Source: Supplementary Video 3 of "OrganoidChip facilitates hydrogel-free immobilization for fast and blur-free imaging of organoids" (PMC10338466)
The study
The authors build a PDMS-on-glass chip meant to hold organoids without hydrogel, and test it with cardiac organoids and canine intestinal organoids, with and without the drug doxorubicin. Cardiac organoids are aggregates of cardiomyocytes differentiated from human induced pluripotent stem cells carrying the calcium sensor GCaMP2; they can contract spontaneously.

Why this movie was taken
It is the brightfield view of one cardiac organoid in a trapping area of the chip, to compare with organoids filmed free in medium. A separate video shows fluorescence. There is one panel and no fluorescent marker is shown here. Each trapping area has a staging chamber (430 µm wide) leading to a wider, lower immobilization chamber (650 µm wide), then a narrow channel to the exit chamber. Drug treatment of this organoid is not stated; probably none. No clock or scale bar is printed; the paper gives 100 frames per second for calcium imaging, but the rate of this brightfield file is not stated.

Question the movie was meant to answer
How do the organoid's shape and position behave over time while it is in the trapping area?

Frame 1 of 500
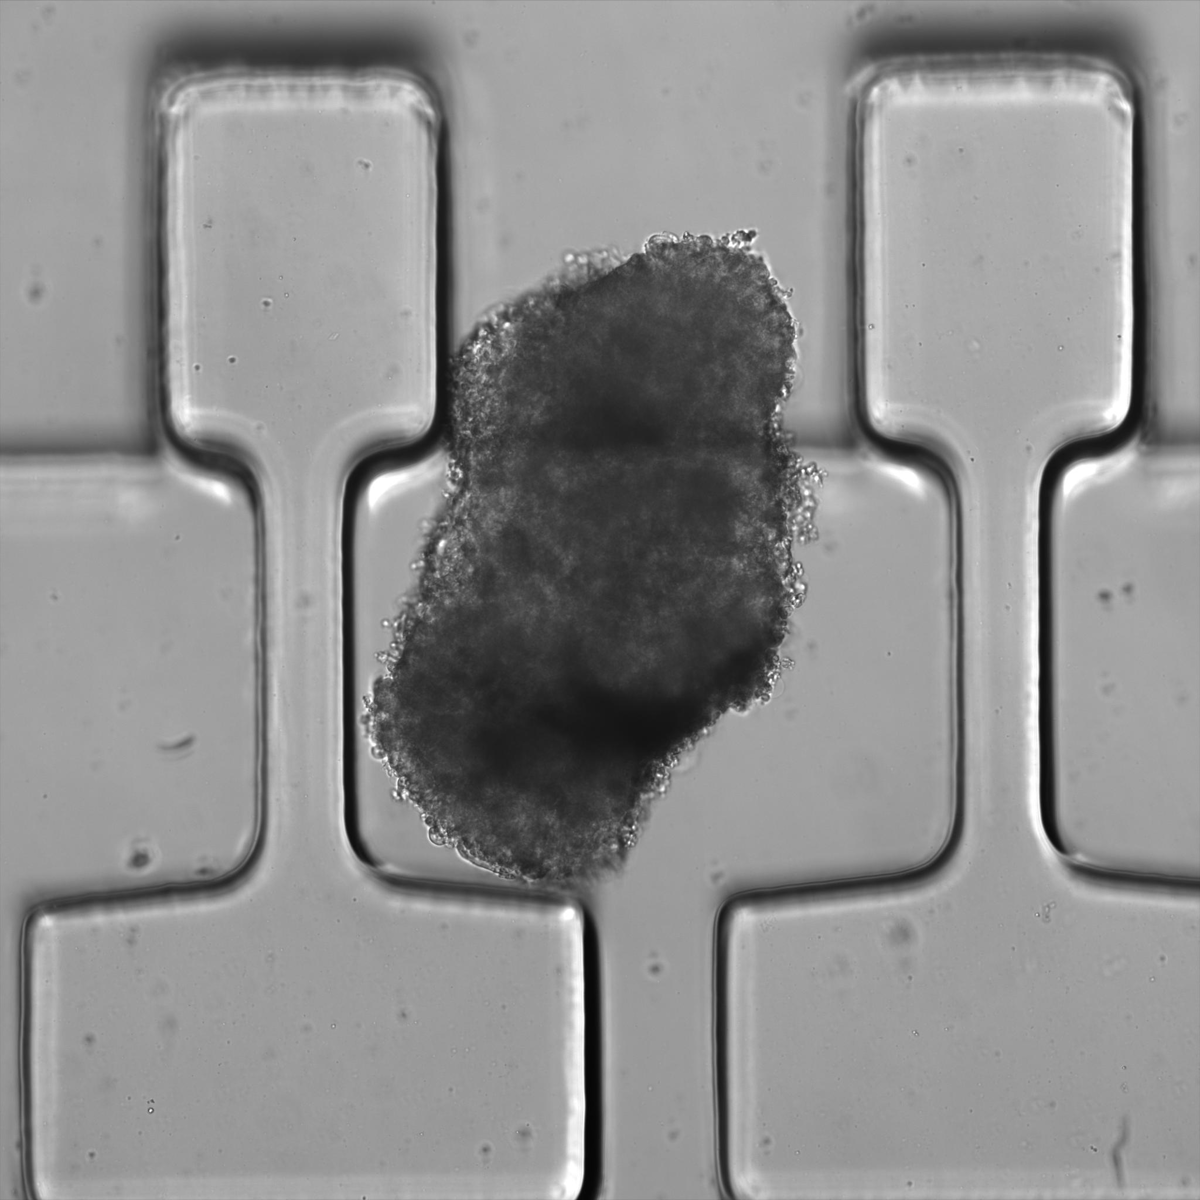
This cardiac organoid is a dense aggregate of cardiomyocytes derived from human induced pluripotent stem cells. In such tissue, spontaneously depolarising cells can set the rhythm and gap junctions pass the action potential between neighbours. Calcium entering through L-type channels releases more from the sarcoplasmic reticulum, and actin and myosin shorten the cells almost together. Relaxation follows as calcium is pumped back into the store and out of the cell. GCaMP2 would report that calcium, but brightfield shows only its mechanical result. The movie therefore tests whether the tissue deforms, and whether the chamber prevents contraction or flow from shifting it.

Judged against the chamber widths, the organoid is roughly 700 µm long and 400 µm across. It straddles the step from the staging chamber into the lower immobilization chamber, with one flank close to the corner between them and its far end against the wall beside the exit channel. These contacts, and probably the low ceiling, could hold it without gel. The tissue is thick enough to block most light, especially in its darkest bands, and is continuous as one mass. Small rounded cells fringe its surface, probably loosely attached or shed. One frame cannot show whether it is beating or at which phase.

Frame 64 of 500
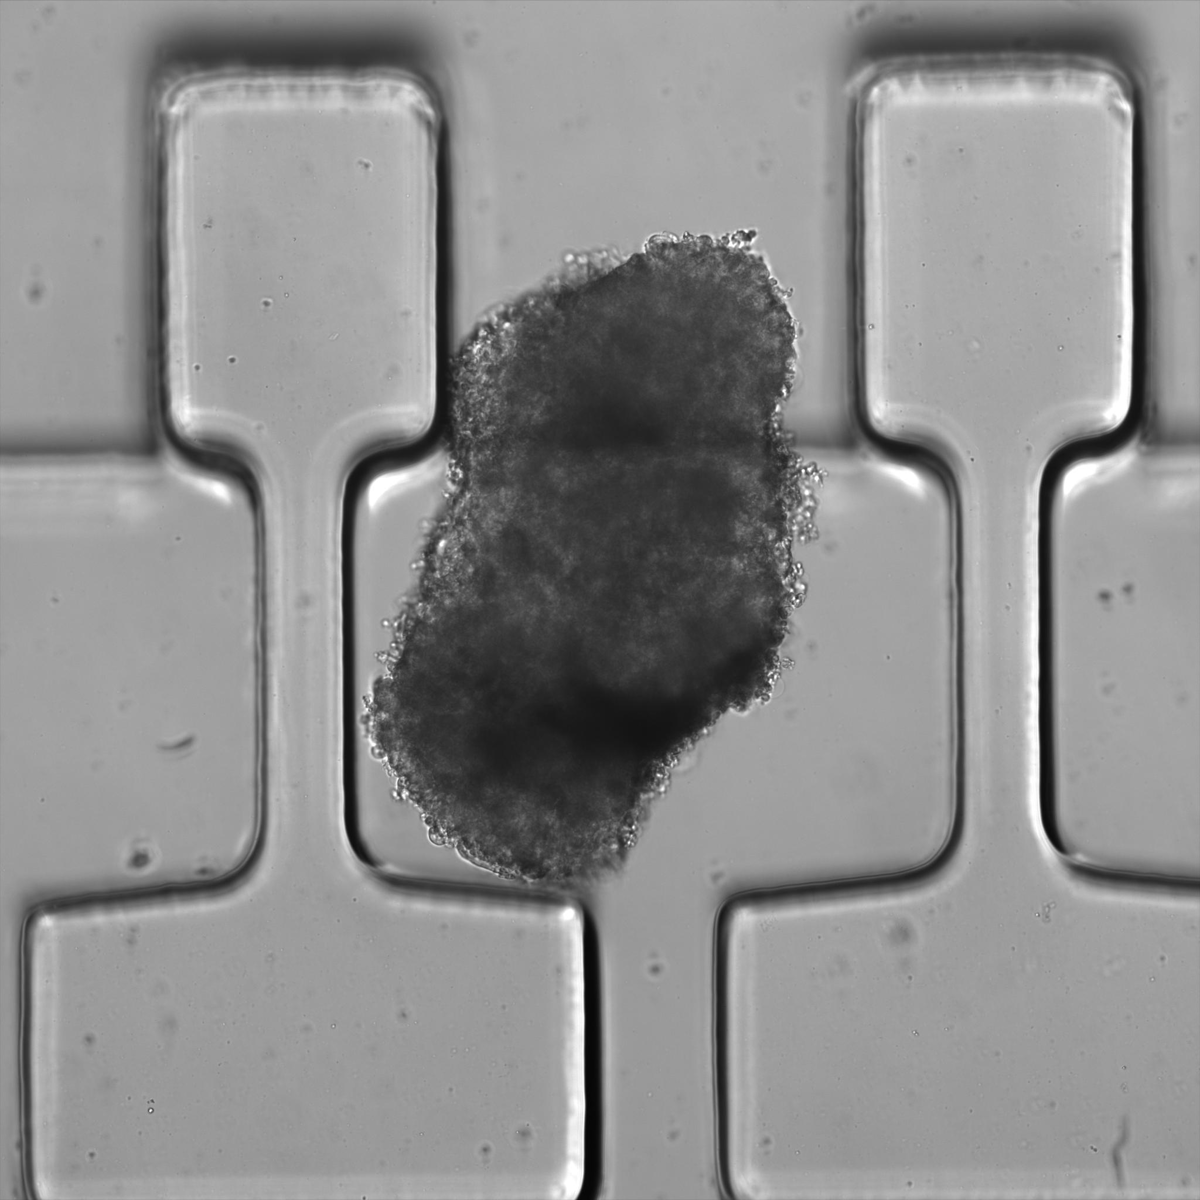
The organoid is at mechanical rest, with its cardiomyocytes between beats. The staging end, both flanks, the end beside the exit channel and the clusters of rounded rim cells keep their places relative to the chamber corner and the step. Flow is therefore not carrying it toward the exit channel, and the rim cells are not visibly coming loose.

The rest is not quite absolute. The tissue in the middle and at the exit end creeps by about 0.2 µm over these frames while the chamber walls stay fixed. That is too slow and small for a beat, and is probably the last viscoelastic recoil after a contraction before the film began.

The stillness does not show that the cells are quiescent. If this file also runs at 100 frames per second, only about 0.6 s has passed. Spontaneous beats about three seconds apart have been reported in human iPSC-derived cardiomyocytes (about 22 per minute, PMC5754453). The tissue may simply be in diastole, with calcium low and the myofilaments relaxed.

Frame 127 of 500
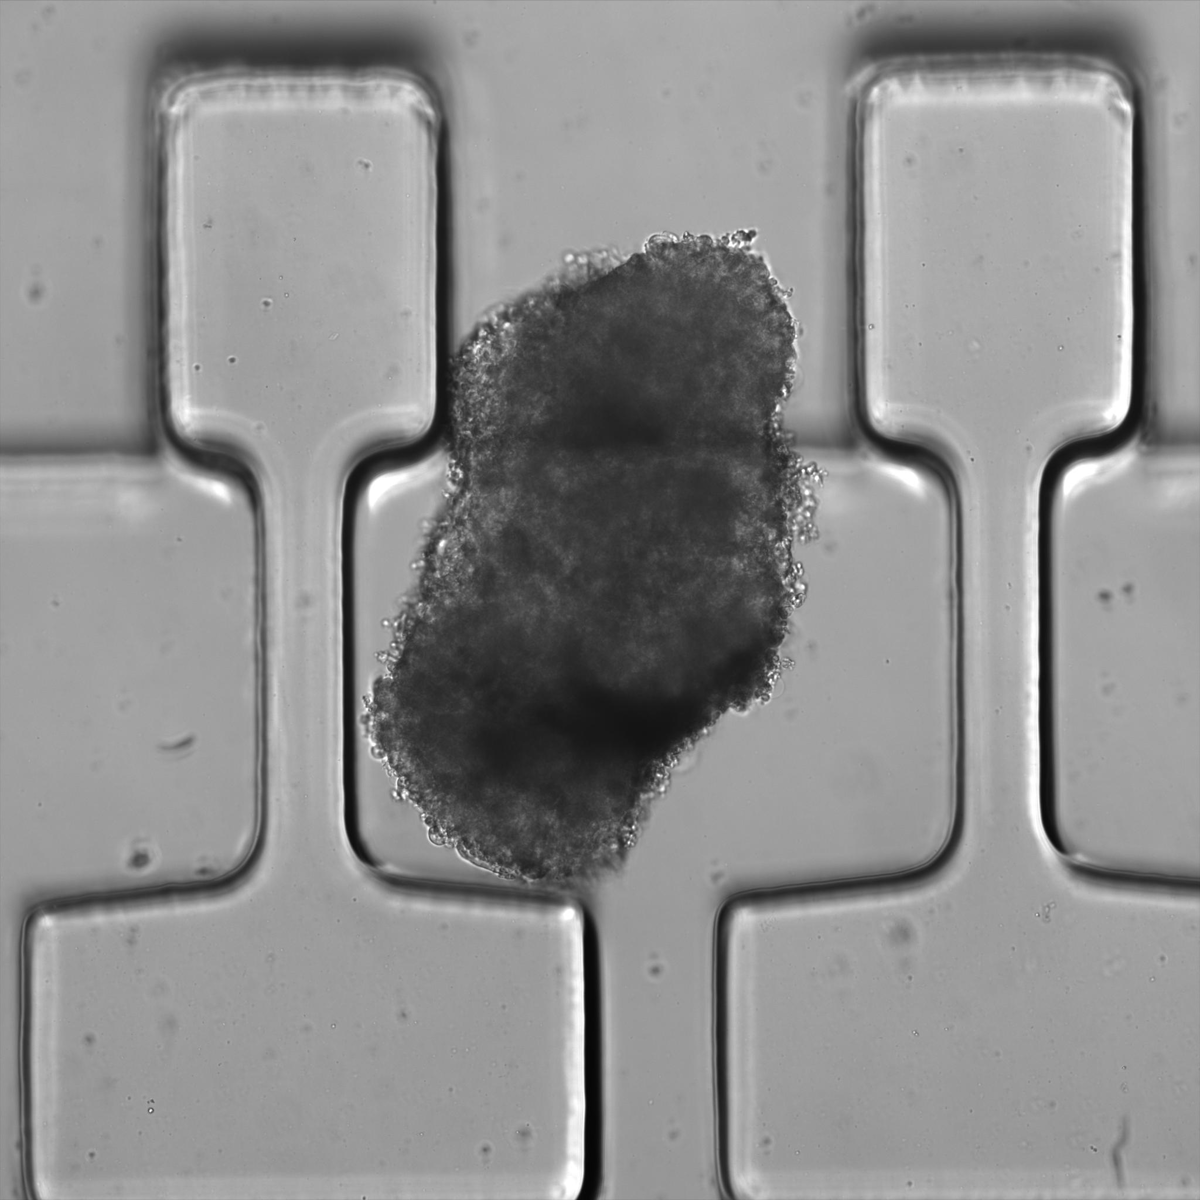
The organoid stays in diastole, keeping its outline and its seat across the step. The exit end remains beside the wall and the rounded rim cells keep their places, so neither a contraction nor residual flow is displacing the tissue. The slow creep seen earlier fades to about 0.1 µm over this interval, as expected of a soft tissue settling fully after an earlier deformation rather than of cells beginning to shorten.

If the file runs at 100 frames per second, about 1.3 s has now passed since the start without a beat. That is no evidence against beating, because cardiac organoids from human iPSCs can pace at only about 11 beats per minute, while pure cardiomyocyte spheroids may reach about 60 (PMC6622471). Brightfield also cannot tell whether small calcium transients occur without visible shortening.

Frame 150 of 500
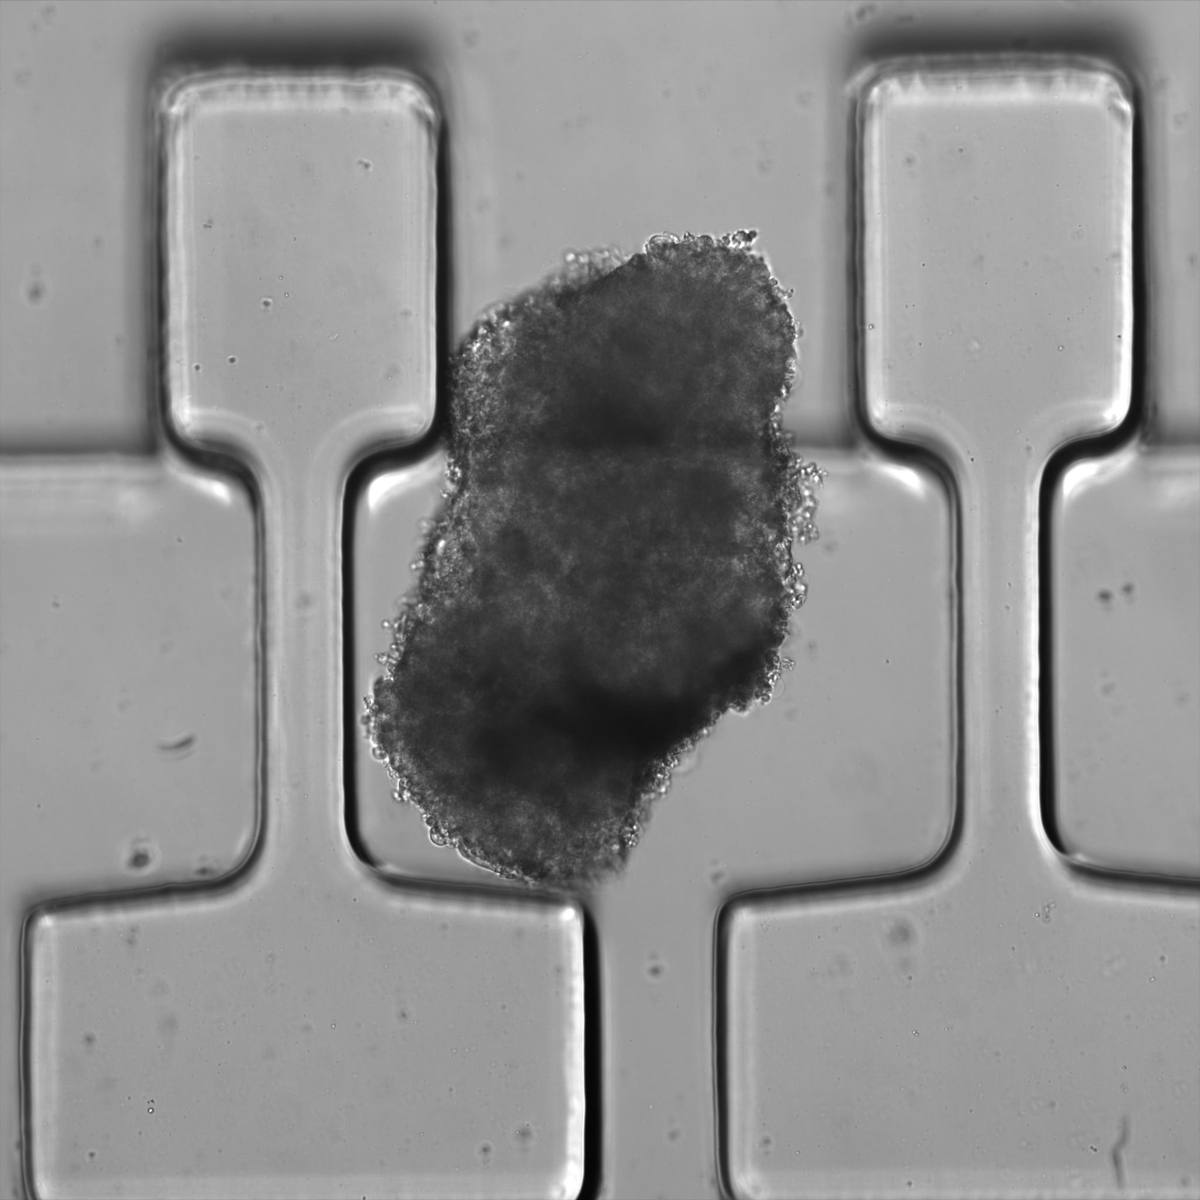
The organoid begins to beat. It rests until about frame 145, then within a few frames the tissue starts to deform while the chamber walls stay still, reaching about a fifth of this beat's eventual size by frame 150. The exit end has already slid nearly 2 µm toward the channel mouth and the lower corner-side flank has drawn over 1 µm away from the side wall. The staging end has moved less than 1 µm.

Movement appears first in the staging-chamber flank lying against the corner wall and in the exit end, then in the middle, and about 0.05 s later at the staging end and free flank, if the file runs at 100 frames per second. Such near-synchrony fits electrically coupled cardiomyocytes, with calcium probably already rising before the force appears. In dissociated cells contraction onset lagged calcium by roughly 160 ms on average, with wide scatter (PMC5754453). The short stagger could reflect conduction, or merely which regions are freest to move. The tissue's own force now begins to test its seat.

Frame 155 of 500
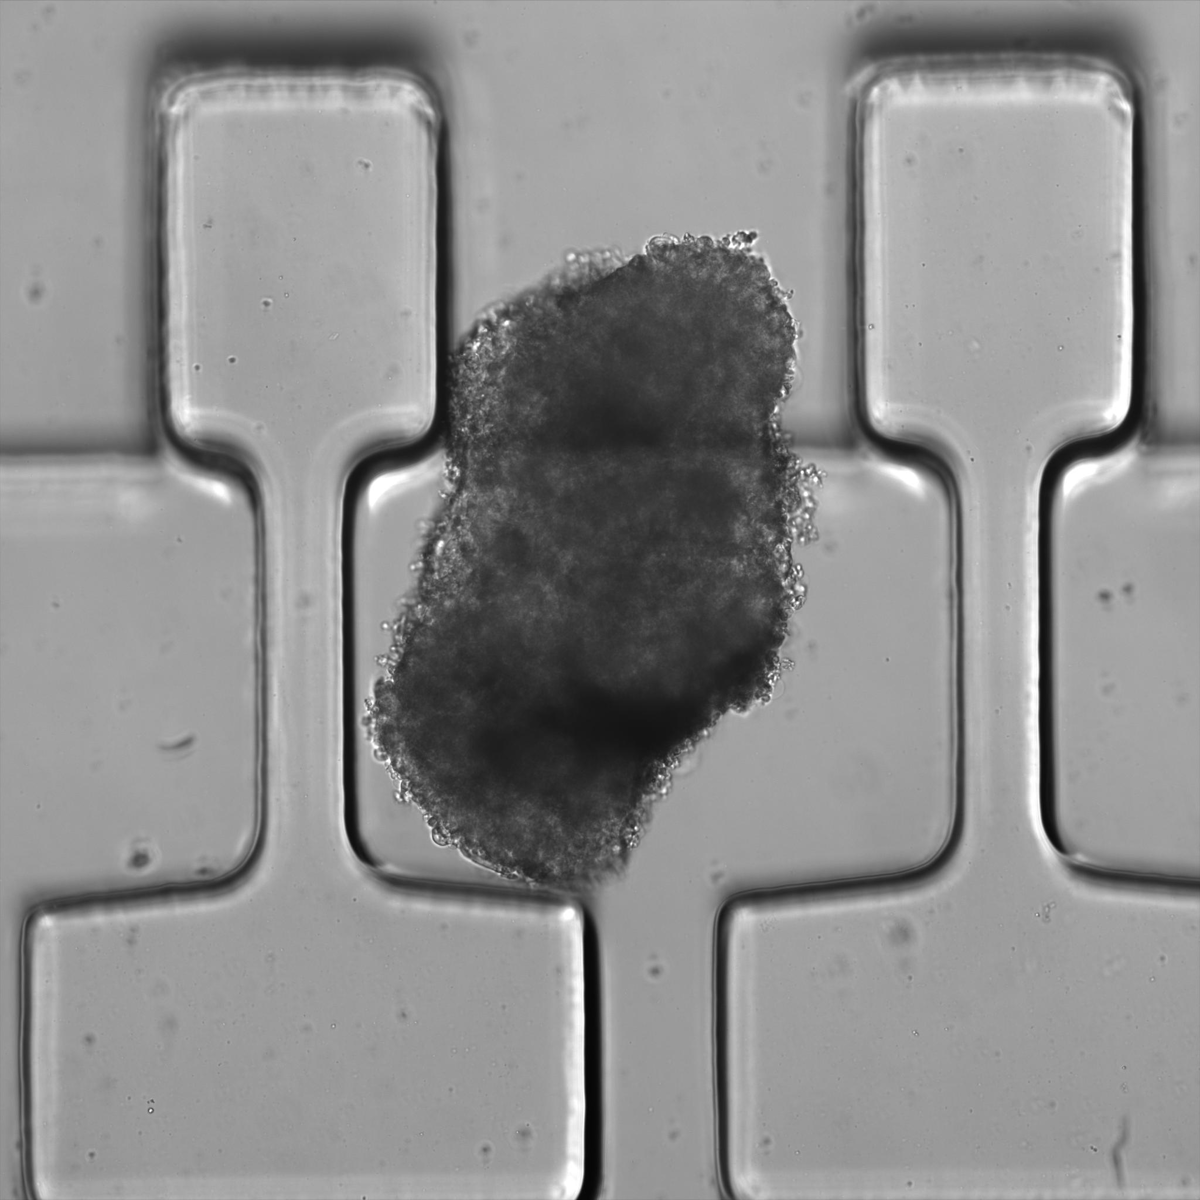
The cardiomyocytes are shortening at their fastest. In these five frames the deformation more than doubles, to about half of its eventual size. The lower corner-side flank has now drawn about 3 µm away from the side wall, carrying its rounded rim cells with it. The exit end has slid over 3 µm toward the channel mouth, and the dark spot inside the tissue has moved nearly 3 µm toward the corner-side flank. The staging end has begun to withdraw toward the step.

If the file runs at 100 frames per second, this takes about 0.05 s, a rate that suits cross-bridge cycling driven by a calcium transient and is far too quick for flow-free drift or creep. The regions move in different directions, so this is deformation of a contracting tissue and not a shift of the whole organoid or stage.

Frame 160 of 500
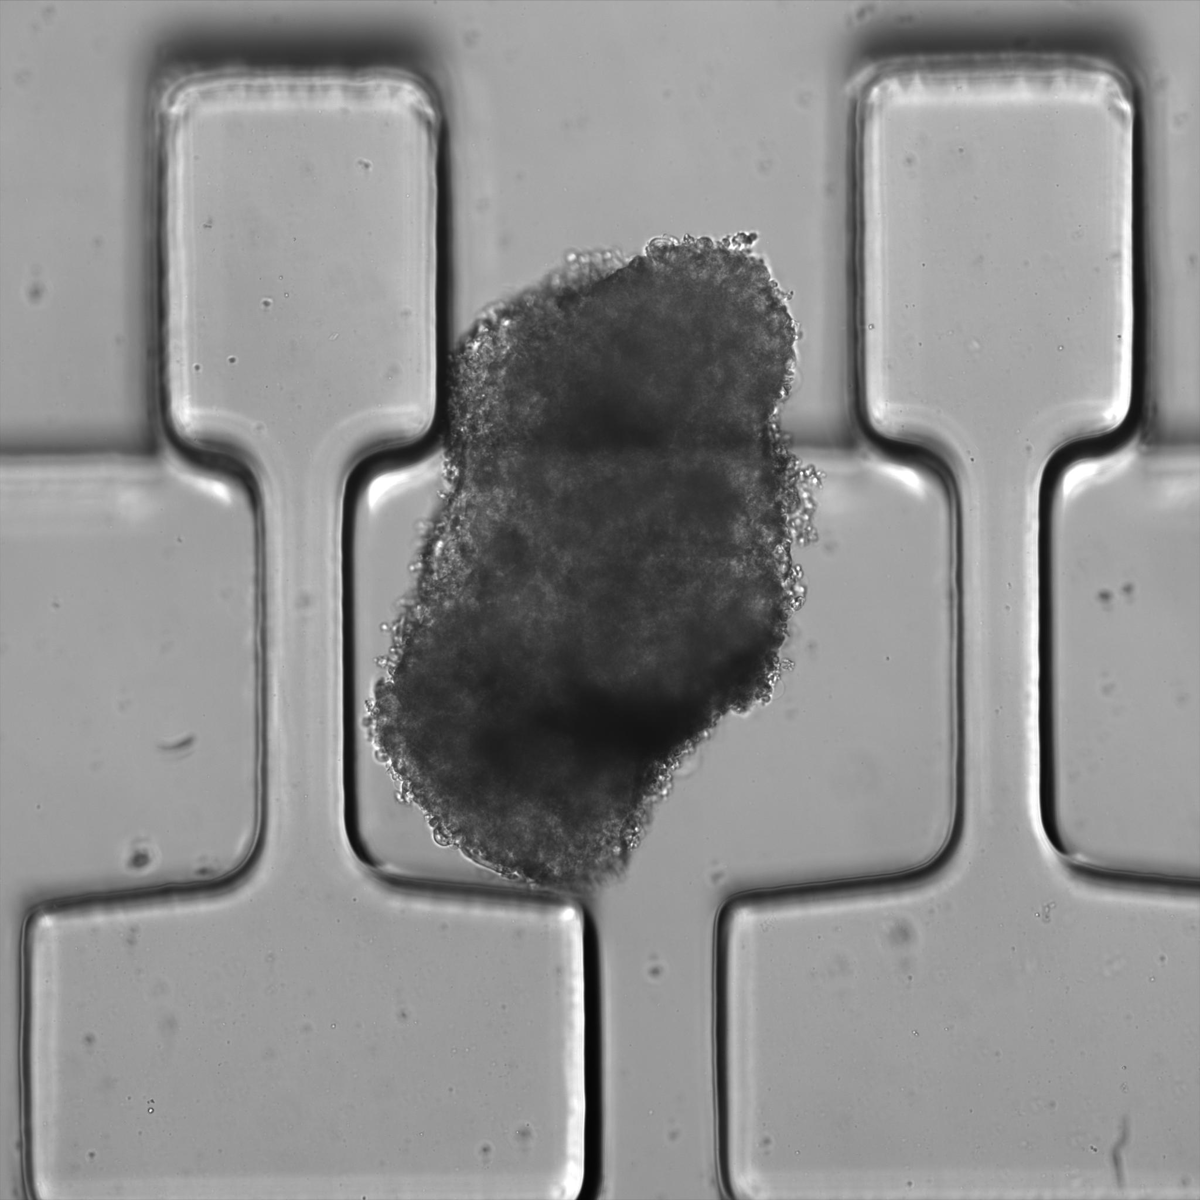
The contraction continues and is now about three-quarters complete. The dark spot inside the tissue has shifted about 4 µm toward the corner-side flank, the lower corner-side flank has drawn over 4 µm away from the side wall, and the staging end has withdrawn about 2.5 µm toward the step. The rounded rim cells ride with the edge and stay attached.

The movement is uneven. Just beyond the step, the corner-side flank bulges outward by nearly 3 µm into the space behind the chamber corner, while its neighbours draw in. Shortening in stronger or stiffer regions probably squeezes or stretches weaker tissue between them, and the corner and walls may redirect it. If the file runs at 100 frames per second, the beat is about 0.15 s old and already slowing, as force nears the tissue's elastic resistance.

